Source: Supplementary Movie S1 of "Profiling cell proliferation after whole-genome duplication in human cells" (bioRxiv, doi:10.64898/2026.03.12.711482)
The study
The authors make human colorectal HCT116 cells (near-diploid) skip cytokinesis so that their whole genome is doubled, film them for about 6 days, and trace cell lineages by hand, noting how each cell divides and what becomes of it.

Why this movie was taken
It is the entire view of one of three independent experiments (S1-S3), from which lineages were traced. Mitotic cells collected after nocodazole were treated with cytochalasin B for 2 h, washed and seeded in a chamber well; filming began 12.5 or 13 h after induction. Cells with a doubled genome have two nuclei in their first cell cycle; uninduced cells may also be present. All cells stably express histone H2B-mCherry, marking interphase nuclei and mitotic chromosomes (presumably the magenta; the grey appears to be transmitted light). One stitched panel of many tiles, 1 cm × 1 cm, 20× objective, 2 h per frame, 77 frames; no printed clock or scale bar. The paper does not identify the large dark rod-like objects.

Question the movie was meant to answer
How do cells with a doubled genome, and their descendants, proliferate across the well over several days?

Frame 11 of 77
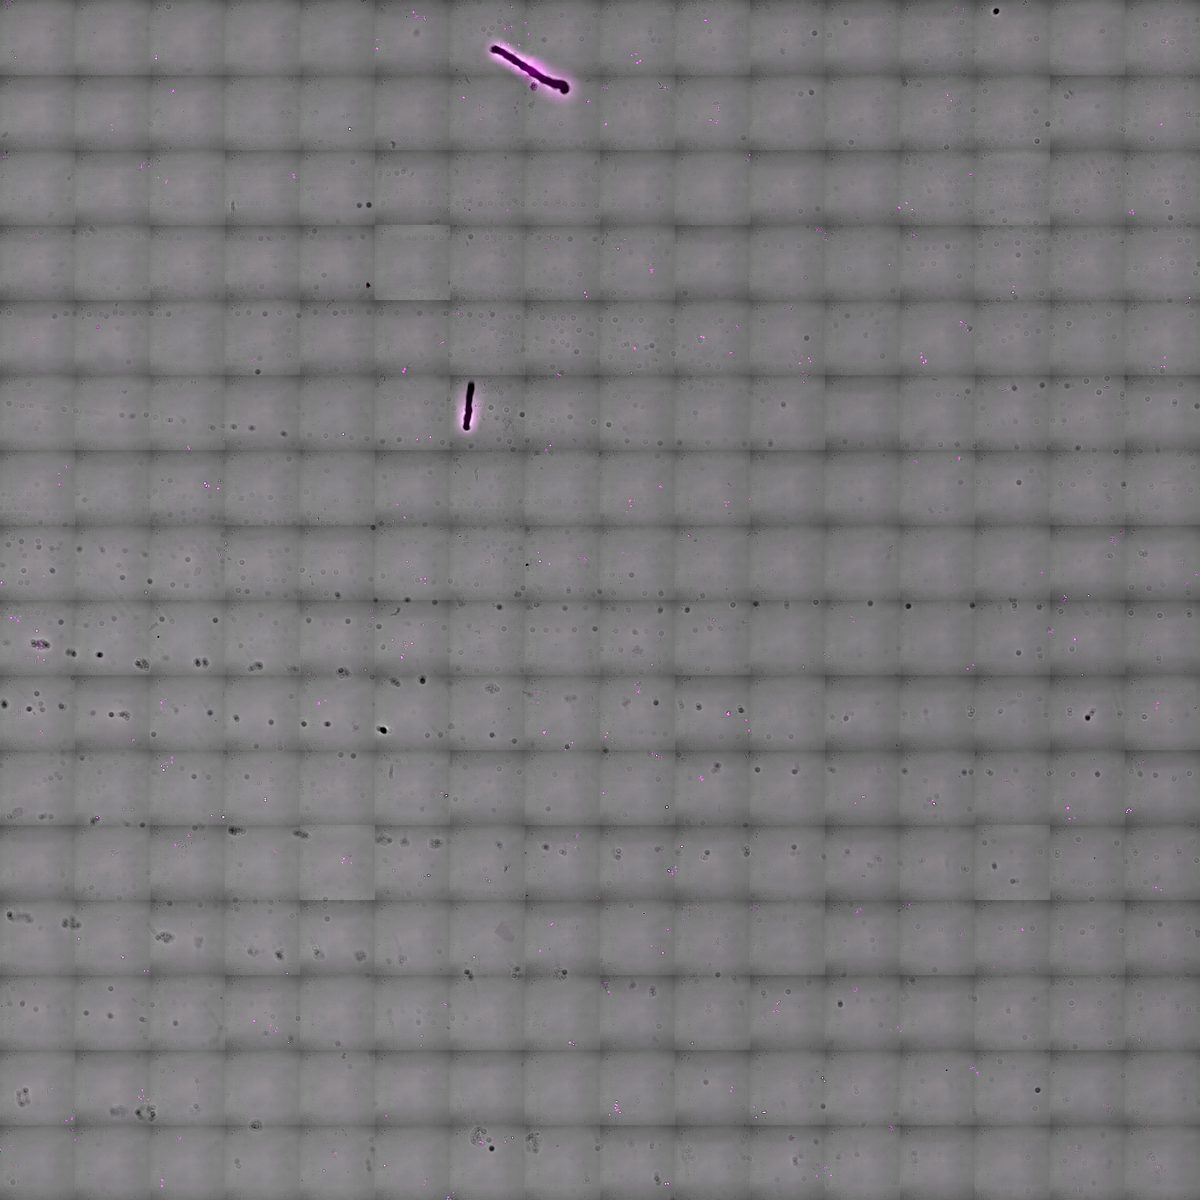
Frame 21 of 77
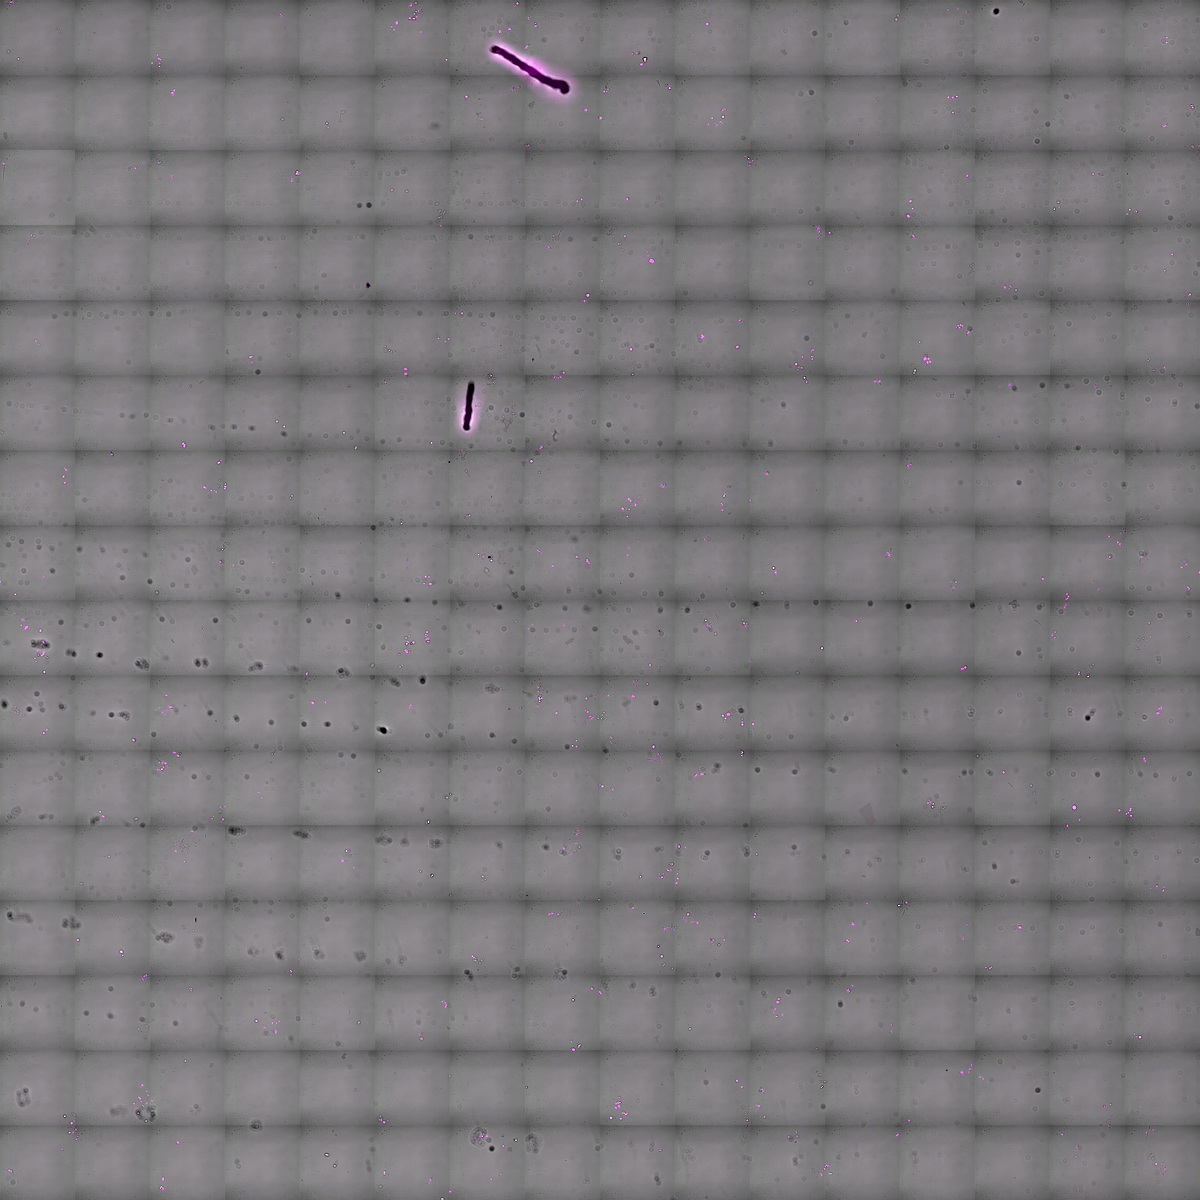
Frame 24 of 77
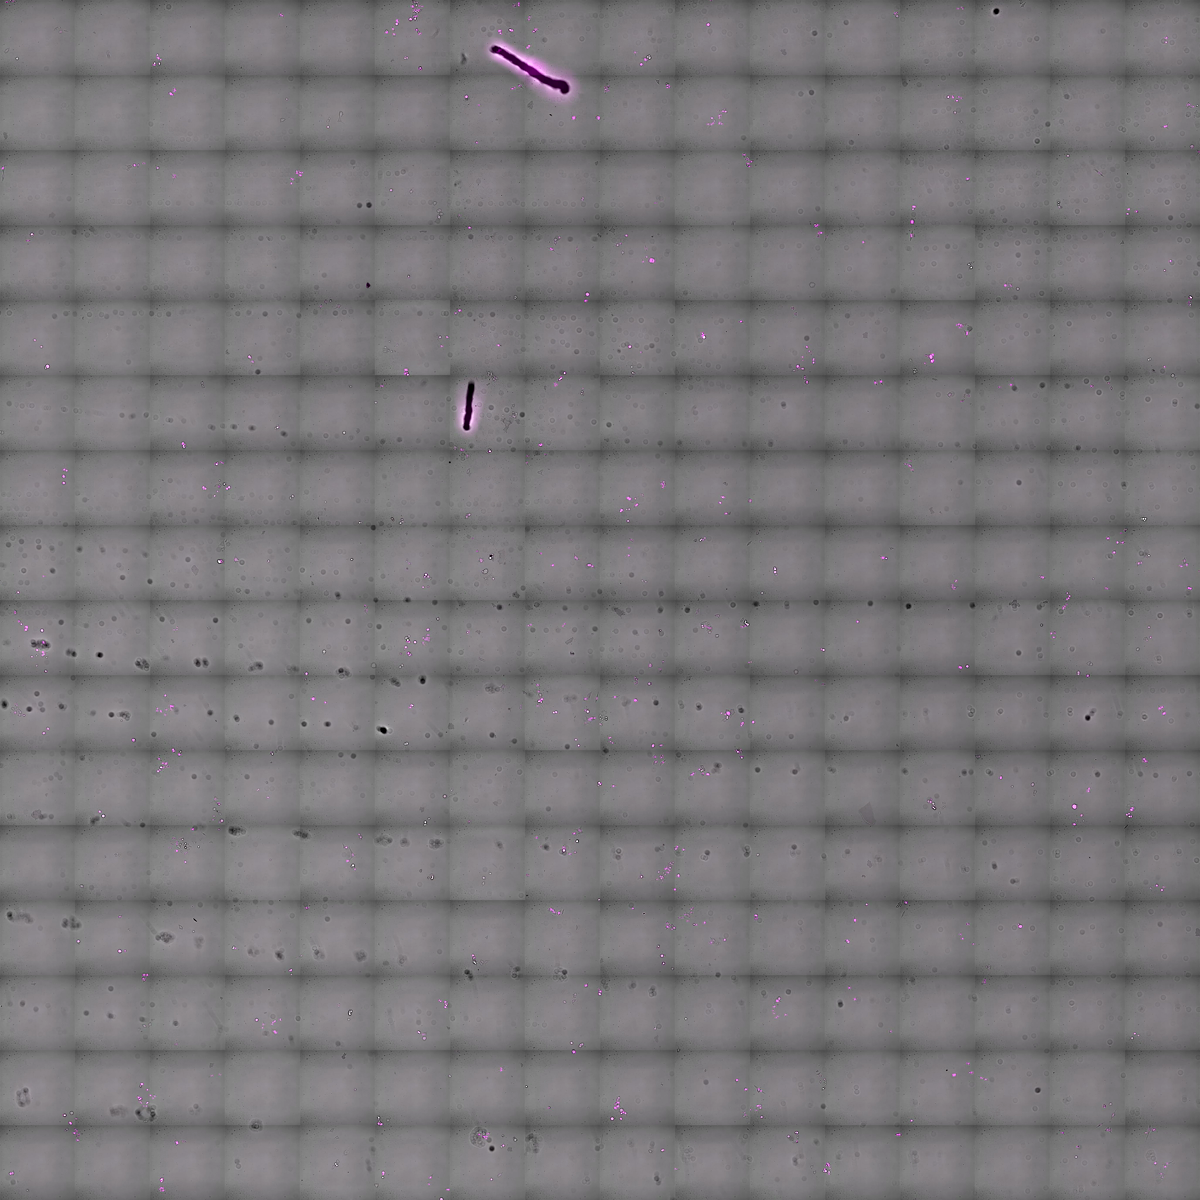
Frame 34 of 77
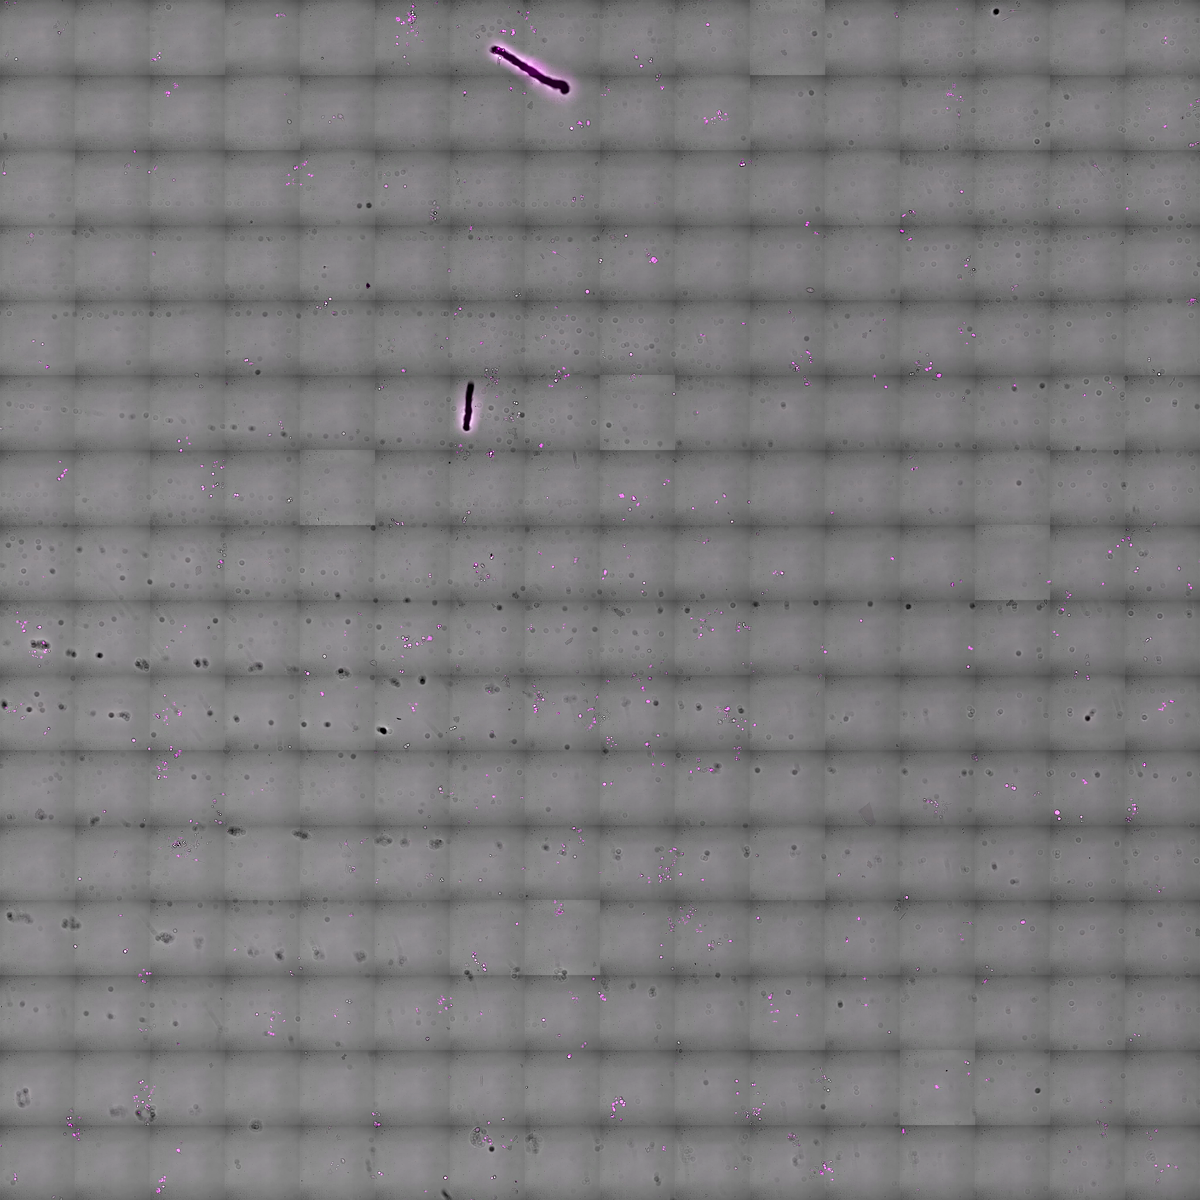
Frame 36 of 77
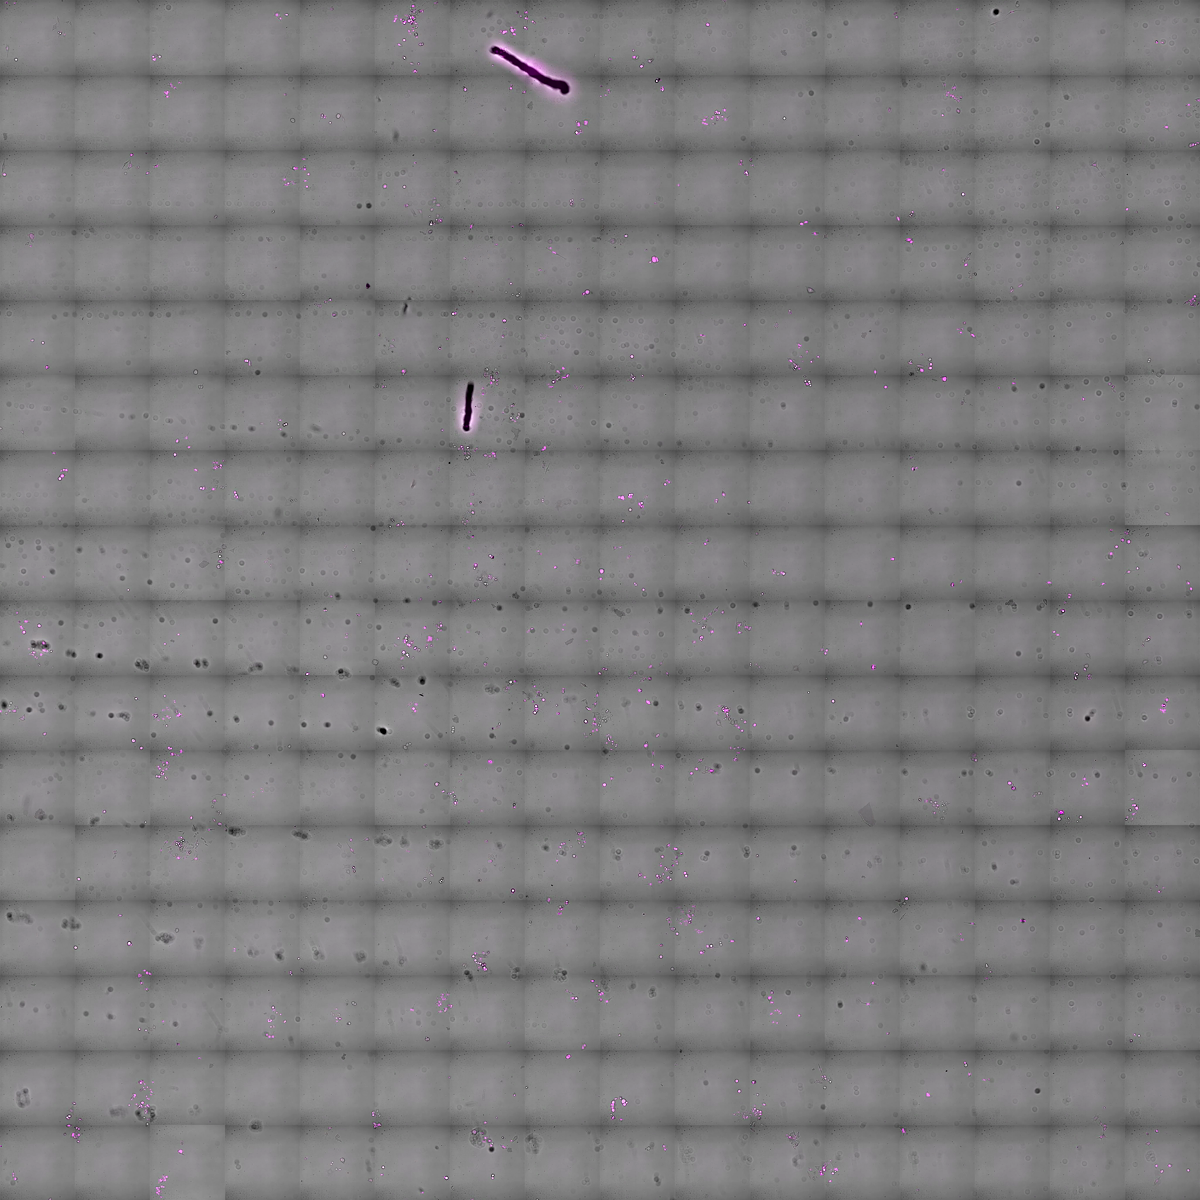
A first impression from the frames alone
A founder rounds once, fails to produce daughters and persists as one giant body for about five days. Seen: a lobed H2B body belongs to a cell that rounds into one refractile sphere at about 43 h (frame 16). Two hours later one lobed body is back, with no separate daughters. It becomes a single compact outline, gains H2B signal until about 79 h, then stays level to the end. Established: mitotic slippage or failed cytokinesis returns cells to interphase with unsegregated or remerged chromatin. Inference: this would be a second genome doubling, perhaps with one more round of DNA synthesis, then long viable arrest. The later plateau suggests that it stopped growing and did not keep endoreplicating.

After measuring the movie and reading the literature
Lopsided division, then a failed one
In one cell lineage from a culture treated to double its genome, a cell appeared to split very unequally, and its large offspring later rounded up as if to divide but came back as one lobed body that stayed a single, increasingly round object for the remaining five days.

This is one lineage, with no verified repeat in three movies, seen at 8.3 um per pixel and 2 h per frame. The tests that would settle the mechanism (full-resolution or fast imaging, DNA content, viability) cannot be run here.

The event is real, but the first reader started too late. A faint cell in frames 1-3 rounds at frame 4 (about 19 h) and leaves two unequal bodies, with about 18% and 82% of their summed magenta signal at frame 14. The lobed 'founder' is thus already a daughter. Fig. 3B shows that two-daughter multipolar divisions can be this unequal.

At frame 16 the large daughter becomes one refractile sphere. Two hours later there is one two-lobed body, about 77 um away. The frame did not shift, no new object appears nearby, and signal is not lost: 1389 before, 1743 after. At one other site the same measurement found 915 followed by 474 plus 464, 18 px apart, so a departed large daughter would probably have been seen. The small bodies around the giant follow the small sister's rounding at frame 18 and I assign them to it (inference).

The leading reading is a second mitosis without separation, by incomplete cytokinesis or quick refusion (about 55%). Touching daughters that fused later (25%) and slippage (10%) remain. Evidence against certainty: my screen scored 69 of 143 isolated roundings as one-to-one, including the target's own frame-4 division; frame 16 is saturated; and at two S3 sites separate bodies end as one large body.

The signal rises threefold between frames 11 and 34, against 1.2-fold for the median object. The later plateau is weak evidence, since up to a third of the body's pixels are clipped; area levels off near frame 33. Rounds of DNA synthesis cannot be counted. The body gains a dark rim and satellites and becomes circular. It does not fragment, unlike a cell in S3, but viable arrest is not shown.

All four figures and all five supplement pages were opened. The paper reports daughter fusion after multipolar mitosis and many arrested progeny. Unbranched steps in Supplement S1, such as lineage 339, may be this fate but are unexplained. The nearest known result is incomplete cytokinesis after multipolar division in tetraploid cells (PMC7250578); repeated failed divisions are known after Aurora B inhibition (PMC11711630). Only this single example is new, and it is an ordinary fate for such cells.

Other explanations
- Two daughters that stayed pressed together, or fused hours later: about 25%. For: two lobes at frames 17-19; several bodies become one large body at two S3 sites; limited resolution. Against: compact outline from frames 20-24 and no separation for about 110 h.
- Mitotic slippage without segregation: about 10%. It would also return one lobed body; not separable at 2 h per frame.
- Rounding or detachment without mitosis: about 5-8%. For: the 77 um move and saturated chromatin. Against: 24 h after the previous rounding, and the lobing changes.
- A daughter left, or another cell took the place: under 5%. No new or missing object in the window, no frame shift.
- Separate question, late fate: dying or dead rounded cell versus viable arrest is open. For death: dark rim, circular shape, satellites. Against: no fragmentation, unlike S3 (454,504) at frame 71.

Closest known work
Nearest: PMC7250578 (Baudoin 2020; opened, passages read). New tetraploid DLD-1 and p53-null RPE-1 cells: multipolar anaphases often have incomplete cytokinesis, giving bi- or trinucleate daughters, and daughters of multipolar divisions more often die or arrest. Same kind of event and fate. Different: cell line, and in the passages read the failure is of part of a division, not return of all chromatin to one cell.
- PMC11711630 (Vora 2025; opened, passages read): after Aurora B inhibitor washout, C33A cells fail division at about 40%, or give one large plus smaller daughters; HCT116 wild-type cells show signs of two failed divisions and no mitotic cells by day 6. Very close in outcome; different trigger.
- PMC13267767 (published source; opened, passages read): daughter fusion after multipolar mitosis; mitotic polarity inferred from total daughter nuclei because anaphase can be missed at 2 h.
- PMC6721694 (opened, passages read): heat stress gives slippage, cytokinesis failure and fusion, with live imaging of fates.
- PMC13672370 (not opened; abstract opening only): slippage gives deformed nuclei; a lead only.
Left as new: only this single example and its order (unequal first division, then no separation of the large product).

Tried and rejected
- Stage shift or splice behind the 77 um jump: rejected.
- 'Founder' identity: rejected; the cell is the larger product of the frame-4 rounding.
- Daughters shed at frames 16-17: none found. Small bodies at frames 19-28 follow the sister's rounding at frame 18 and are assigned to it by inference; a small piece from the giant is not excluded, notably (644,260), first seen at frame 19.
- Plateau as proof that endoreplication stopped: rejected, because the display clips.
- Automated screen for repeats: not specific; best candidate not upheld.
- S2 (407,633), very bright from frame 26 and unchanging: likely not a cell, set aside.

